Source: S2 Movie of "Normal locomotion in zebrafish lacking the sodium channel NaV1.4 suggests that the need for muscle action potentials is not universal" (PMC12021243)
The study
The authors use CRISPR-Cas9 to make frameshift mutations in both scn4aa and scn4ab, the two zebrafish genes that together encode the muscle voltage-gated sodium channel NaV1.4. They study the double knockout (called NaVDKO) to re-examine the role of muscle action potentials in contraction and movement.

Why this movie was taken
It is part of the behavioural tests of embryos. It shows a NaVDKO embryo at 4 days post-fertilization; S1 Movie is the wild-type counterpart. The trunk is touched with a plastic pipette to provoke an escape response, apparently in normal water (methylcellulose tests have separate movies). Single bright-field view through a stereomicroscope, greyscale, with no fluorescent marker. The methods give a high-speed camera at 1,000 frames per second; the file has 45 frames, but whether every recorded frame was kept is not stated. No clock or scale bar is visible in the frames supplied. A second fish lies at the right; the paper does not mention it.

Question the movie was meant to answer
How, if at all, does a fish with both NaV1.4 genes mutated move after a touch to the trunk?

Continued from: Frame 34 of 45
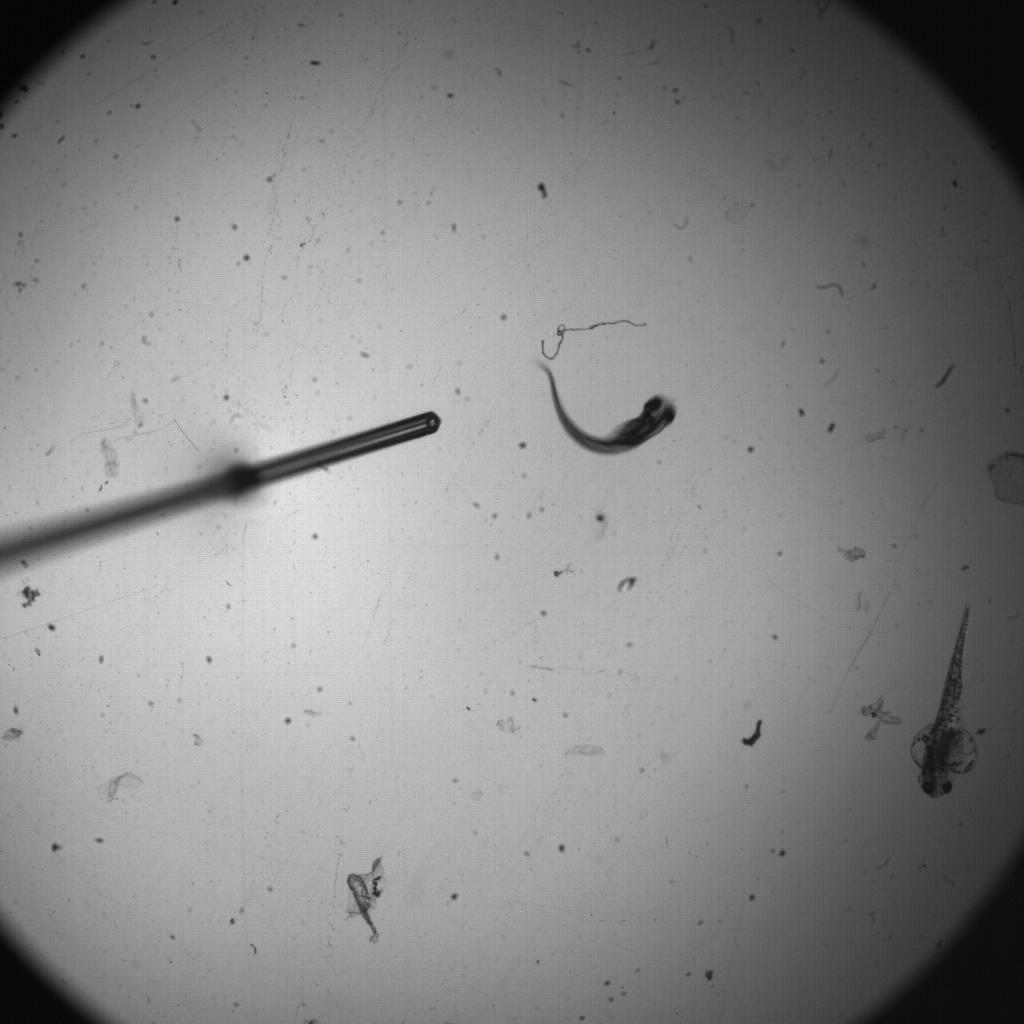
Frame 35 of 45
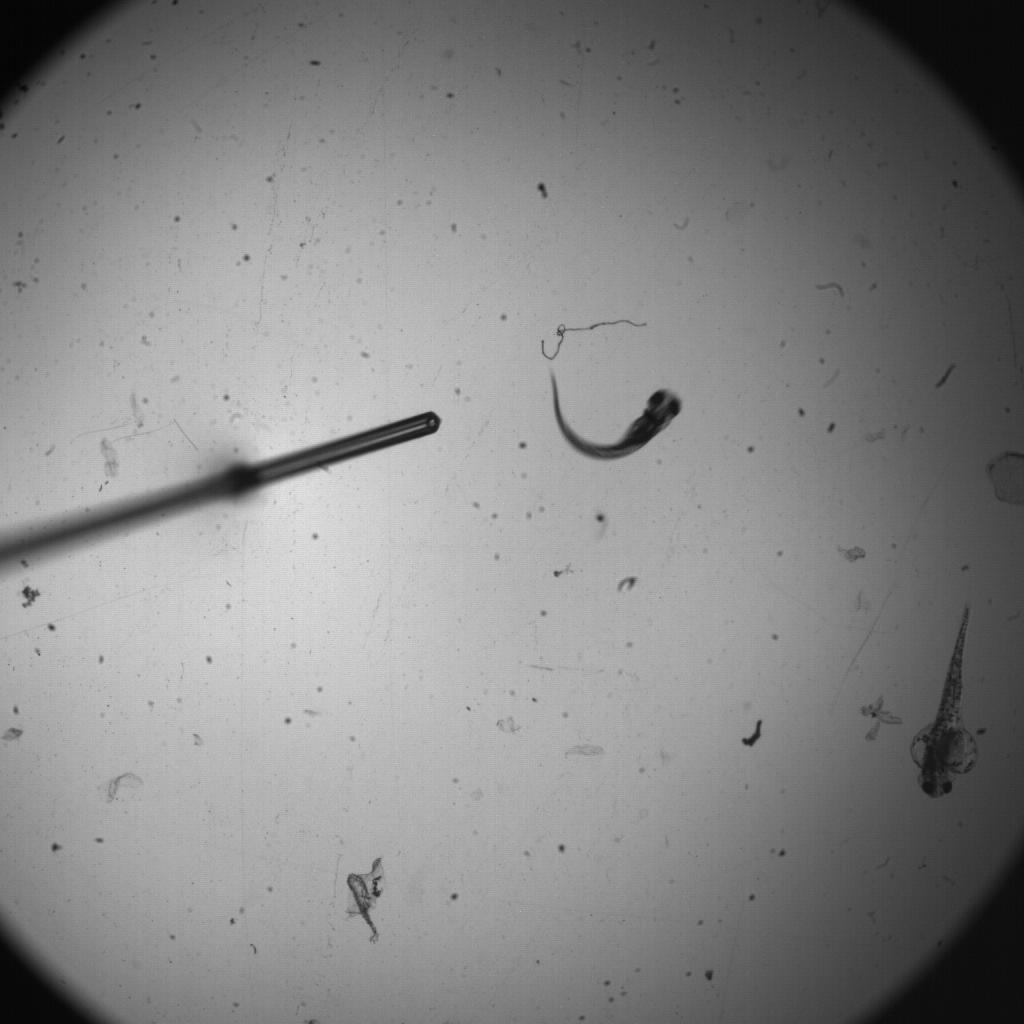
The mutant's opening-flank myotomes complete the fifth bend as it passes into the rear body, so fibres of the mid- and rear trunk are probably now doing most of the pulling. The head turns roughly another 10 degrees away from the touched side, about half its turn in the frame before. The last hook of the fourth bend leaves the tail tip, so the whole body now curves one way. The curve is centred on the mid-trunk, while the region just behind the head is fairly straight, perhaps because its fibres are beginning to relax.

A third complete passage along the opening flank shows that the wave still reaches the tail. Tail fibres without NaV1.4 probably still contract on this cycle, although passive bending by water and the trunk could help carry the curve there. The head advances only slightly as the tail is drawn after it, so this moment is mostly turning. No sixth bend has begun.

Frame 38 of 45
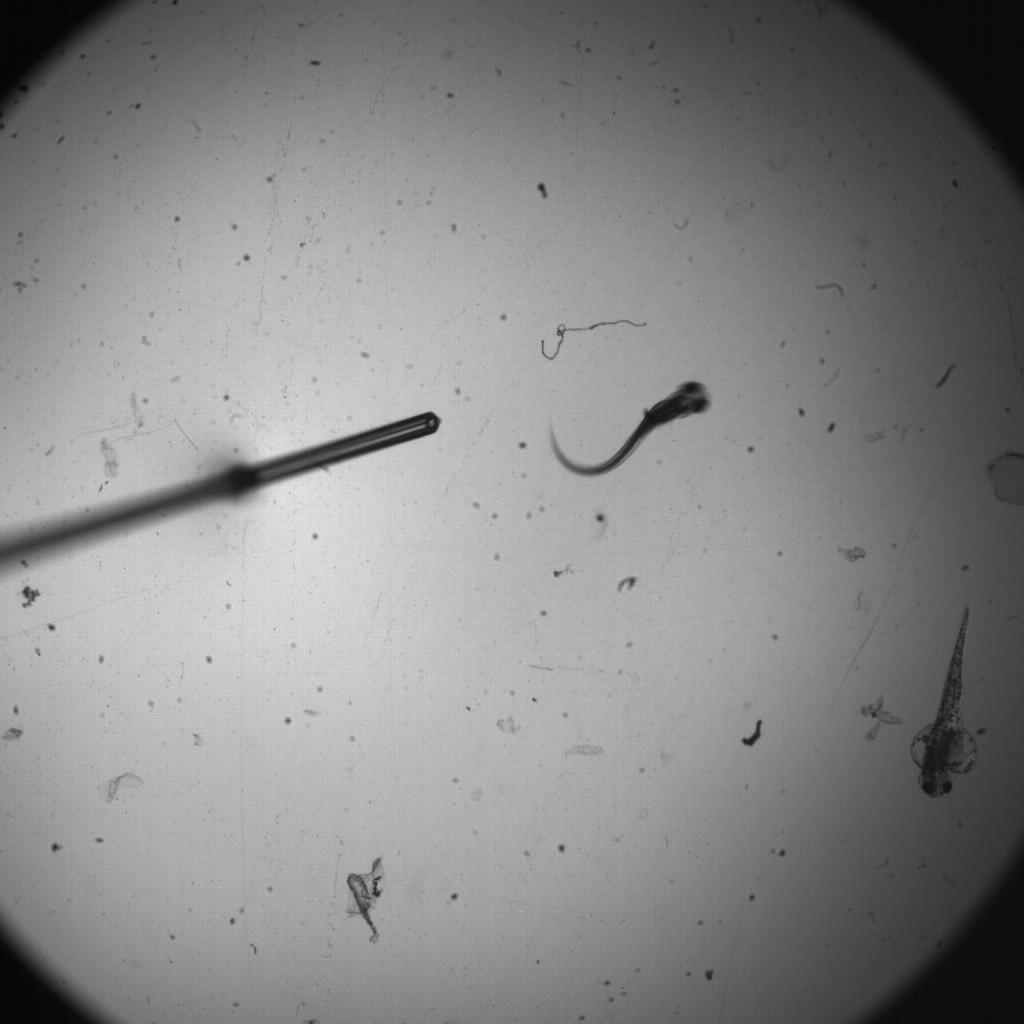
The mutant's muscle appears to start a sixth bend: myotomes just behind the head on the touched flank are probably shortening for a third time while the fifth bend moves into the tail. The head stops turning away and swings back toward the touched side by roughly 35 degrees, slowly at first and then at about 15 degrees per frame. By frame 38 the region behind it has passed straight and angles slightly toward the touched flank, while the rear trunk and tail stay deeply hooked the other way. So shallow a reversal could still owe something to recoil and water forces. The larva has also levelled from its roll, with both eyes and a narrow trunk again seen from above.

The head advances by roughly a sixth of a body length and the tail tip is drawn after it, while the fifth bend's crest shifts only slightly backward in the water, so the wave still yields thrust. If this bend grows, both flanks will have been recruited three times, and fibres without NaV1.4 would probably still be clearing and re-releasing calcium in step with spinal rhythm.

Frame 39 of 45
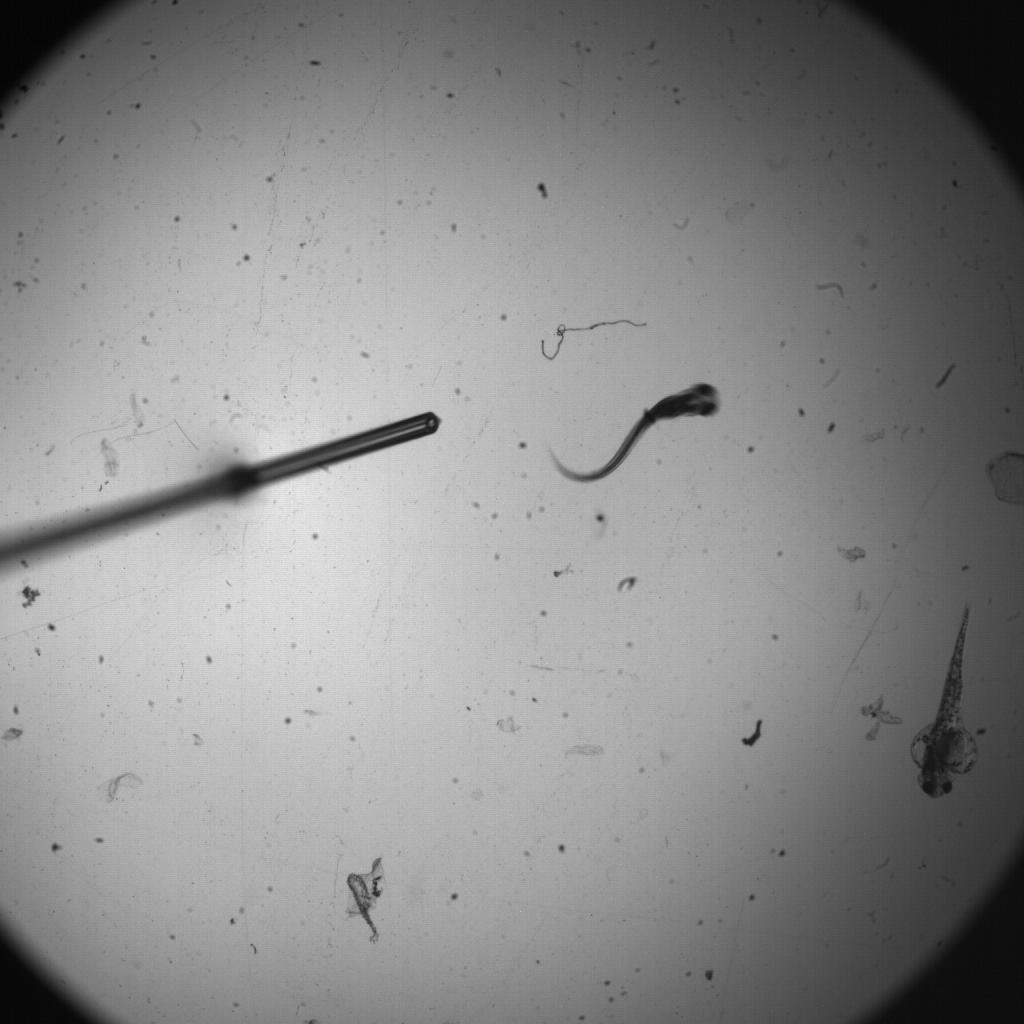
The mutant's muscle continues the reversal suspected at frame 38, and a sixth bend is now likely: myotomes just behind the head on the touched flank are probably shortening for a third time. In this one frame the head turns another 10 to 15 degrees toward that flank, at least as fast as before. The angle between head and trunk sharpens past straight, making a clearer S. Recoil should weaken once the body passes straight, so this favours active contraction, although the new bend is still shallow.

The rear trunk and tail keep the fifth bend, but its hook opens as the tail tip sweeps back by roughly a tenth of a body length. Its crest slips slightly backward while the head advances by about a twentieth, as expected of a wave still giving some thrust. Fibres without NaV1.4 therefore probably still follow the alternating spinal command into a third cycle, with no obvious loss of timing.

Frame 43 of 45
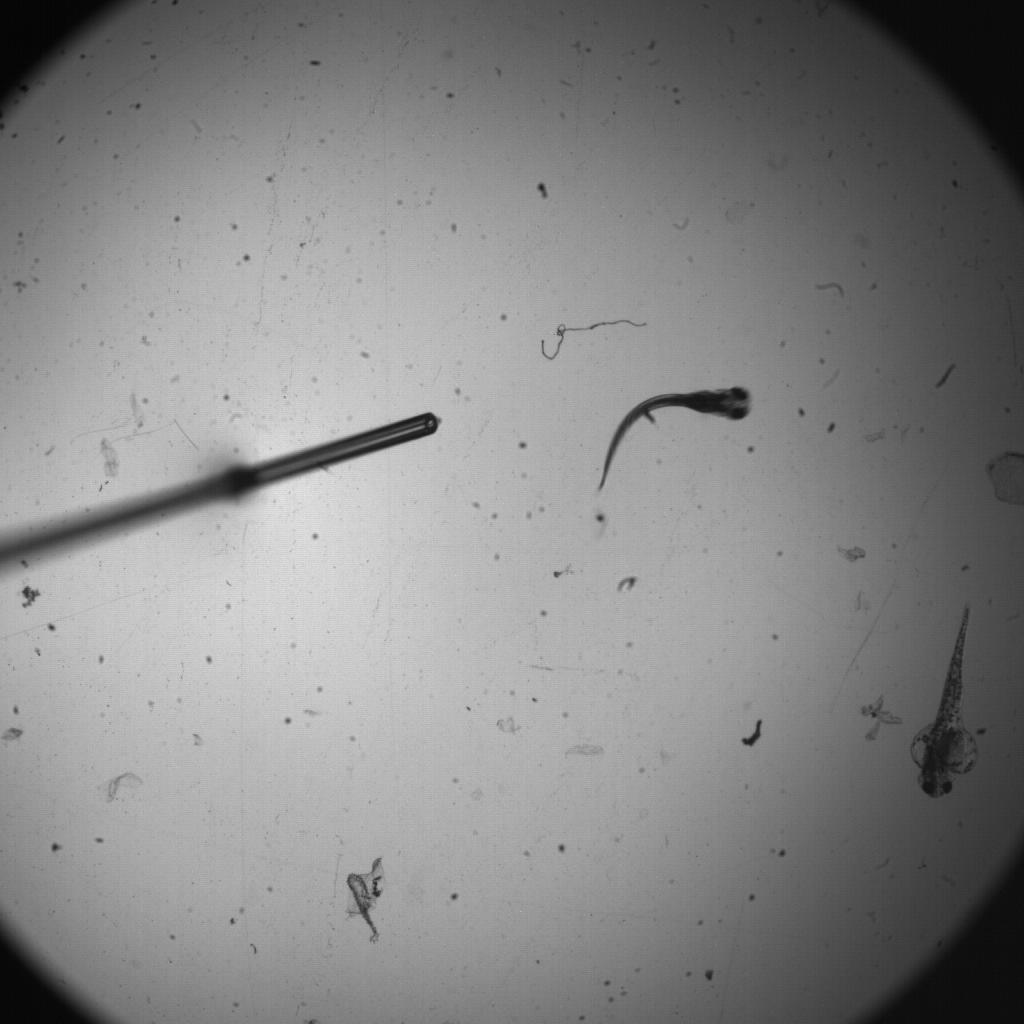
The mutant's muscle completes the sixth bend, so the touched flank has very probably contracted a third time without NaV1.4. The head turns roughly another 20 degrees toward that flank by frame 41, then holds its course. Meanwhile the arch grows and its peak shifts from just behind the head into the mid-trunk. Growth this far past straight makes recoil alone unlikely, and the later phase probably reflects myotomes further back taking over.

The fifth bend shrinks to a small hook at the tail tip and disappears by frame 43. Its crest shifts little in the water while the tail is drawn forward off it and the head advances by roughly a sixth of a body length, so the wave still yields thrust with little slip.

Both flanks have now taken three turns, at intervals that show no obvious lengthening. Synaptic depolarization probably still releases calcium on each cycle, although residual excitability, peak force and wild-type equivalence remain untested here. No seventh bend is clear yet.

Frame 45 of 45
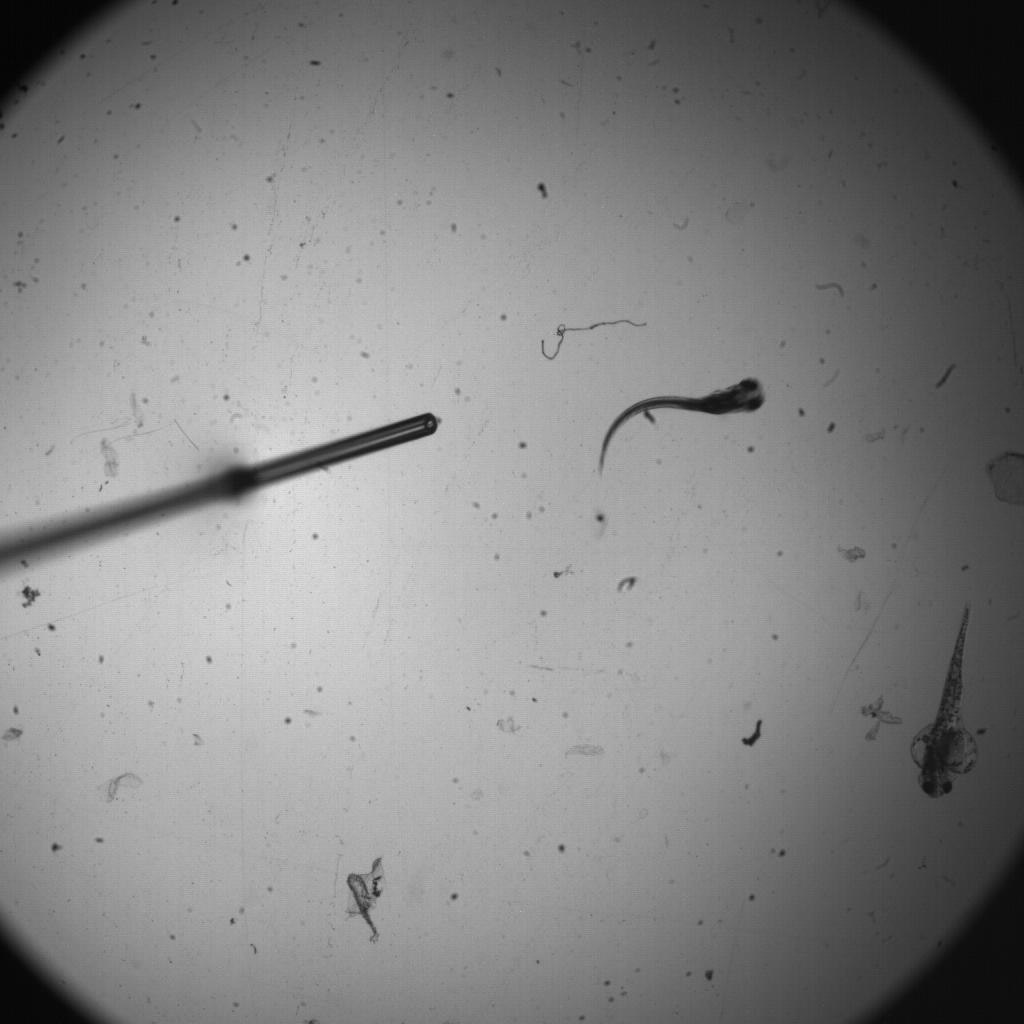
The mutant's muscle on the opening flank probably begins a fourth contraction as the sixth bend passes into the tail. Over two frames the head swings back roughly 20 degrees, away from the touched side, and the region behind it becomes slightly concave on the opening flank, while the rear body keeps the old curve in a shallow S. So small a reversal could still be partly recoil, and the movie ends before it can grow.

The head advances by just under a tenth of a body length and the tail is drawn after it, while the sixth bend's crest stays nearly fixed in the water, so thrust continues. The opening flank's turns start about 12 to 14 frames apart, without clear slowing. At 1 ms per frame that is a rhythm of roughly 70 to 80 cycles per second.

The movie therefore shows that a larva lacking NaV1.4 can perform a coordinated escape and three cycles of fast swimming. It does not test endurance, because the movement lasts only about 40 ms. Graded synaptic depolarization along each fibre probably drives calcium release, but proving this needs voltage recordings.

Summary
A touch normally excites skin sensory neurons, then hindbrain escape neurons and spinal motor neurons, whose acetylcholine depolarizes muscle. NaV1.4 normally converts this into an action potential that triggers calcium release through CaV1.1 and RyR1. This larva lacks that channel, yet its muscle answers the touch. It stays straight through frame 3, then bends from frame 4 into a deep C away from the pipette, which turns the head about 120 degrees and peaks at frames 9–10. The touched flank makes the counter-stroke at frames 11–17. Bends then alternate and run tailward: the third reaches the tail by frame 24, the fourth by 30, the fifth by 35 and the sixth by 43, and a seventh is probably starting at 45. The larva rolls partly onto its side at about frames 20–34, so the depth of those bends is a projection. Its head ends about one and a half body lengths from the start, swimming roughly 60 degrees away from its first heading. Lamp flicker every 8.3 frames fits 120 Hz at 1,000 frames per second, so the record very probably lasts 45 ms. Synaptic depolarization probably releases calcium directly, but this movie records neither voltage nor calcium.

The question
The mutant makes a complete escape: a C-bend away from the touch, a counter-bend, then repeated alternating waves that carry it forward. For this one larva, the movie clearly answers whether and how it moves. The pipette stays nearly stationary, so the movement is not a push. Functional NaV1.4 is therefore not required for this response, provided the genotype is as stated. Beside the one wild-type larva in the study's companion movie, it looks much alike: the opening head turn is about 120 degrees in 6 ms in both, both reverse about every 5–8 ms, and the head is about 1.4 body lengths from its start after 44 frames in both. One animal of each kind cannot exclude a modest deficit in force. In adults carrying other scn4aa and scn4ab mutations, another group found C-bend and speed indistinguishable from controls (PMC12604801). This movie does not show whether muscle action potentials are truly absent.

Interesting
1. The opening flank starts its turns every 12–14 ms, about 70–80 cycles per second, without clear slowing. In other work, fast muscle is recruited for escapes and high-frequency swimming (PMC11697752), so fast fibres without NaV1.4 probably follow this rhythm. Zebrafish fast fibres carry endplates so densely that depolarization should reach the whole membrane with little loss (PMC12604801), and the study's calcium movie of a mutant shows repeated calcium rises in muscle. I am confident in the rhythm, less so in the cause. Paired motor neuron–muscle recordings during long trains would test it and could reveal later fatigue.

2. The body slides through bend crests that stay nearly fixed in the water, most clearly at frames 31–34. Muscle force may therefore be well matched to drag, with little slip. I am moderately sure, from one larva. Midline tracking and flow imaging, beside wild type and in thicker fluid, would test for a hidden force deficit.

3. The wave reaches the tail tip in every completed cycle. Tail fibres may receive enough synaptic drive of their own, or stiffness and water may carry the bend passively. I am unsure which. Segmental calcium imaging, or locally blocking acetylcholine receptors in the tail, would separate them.

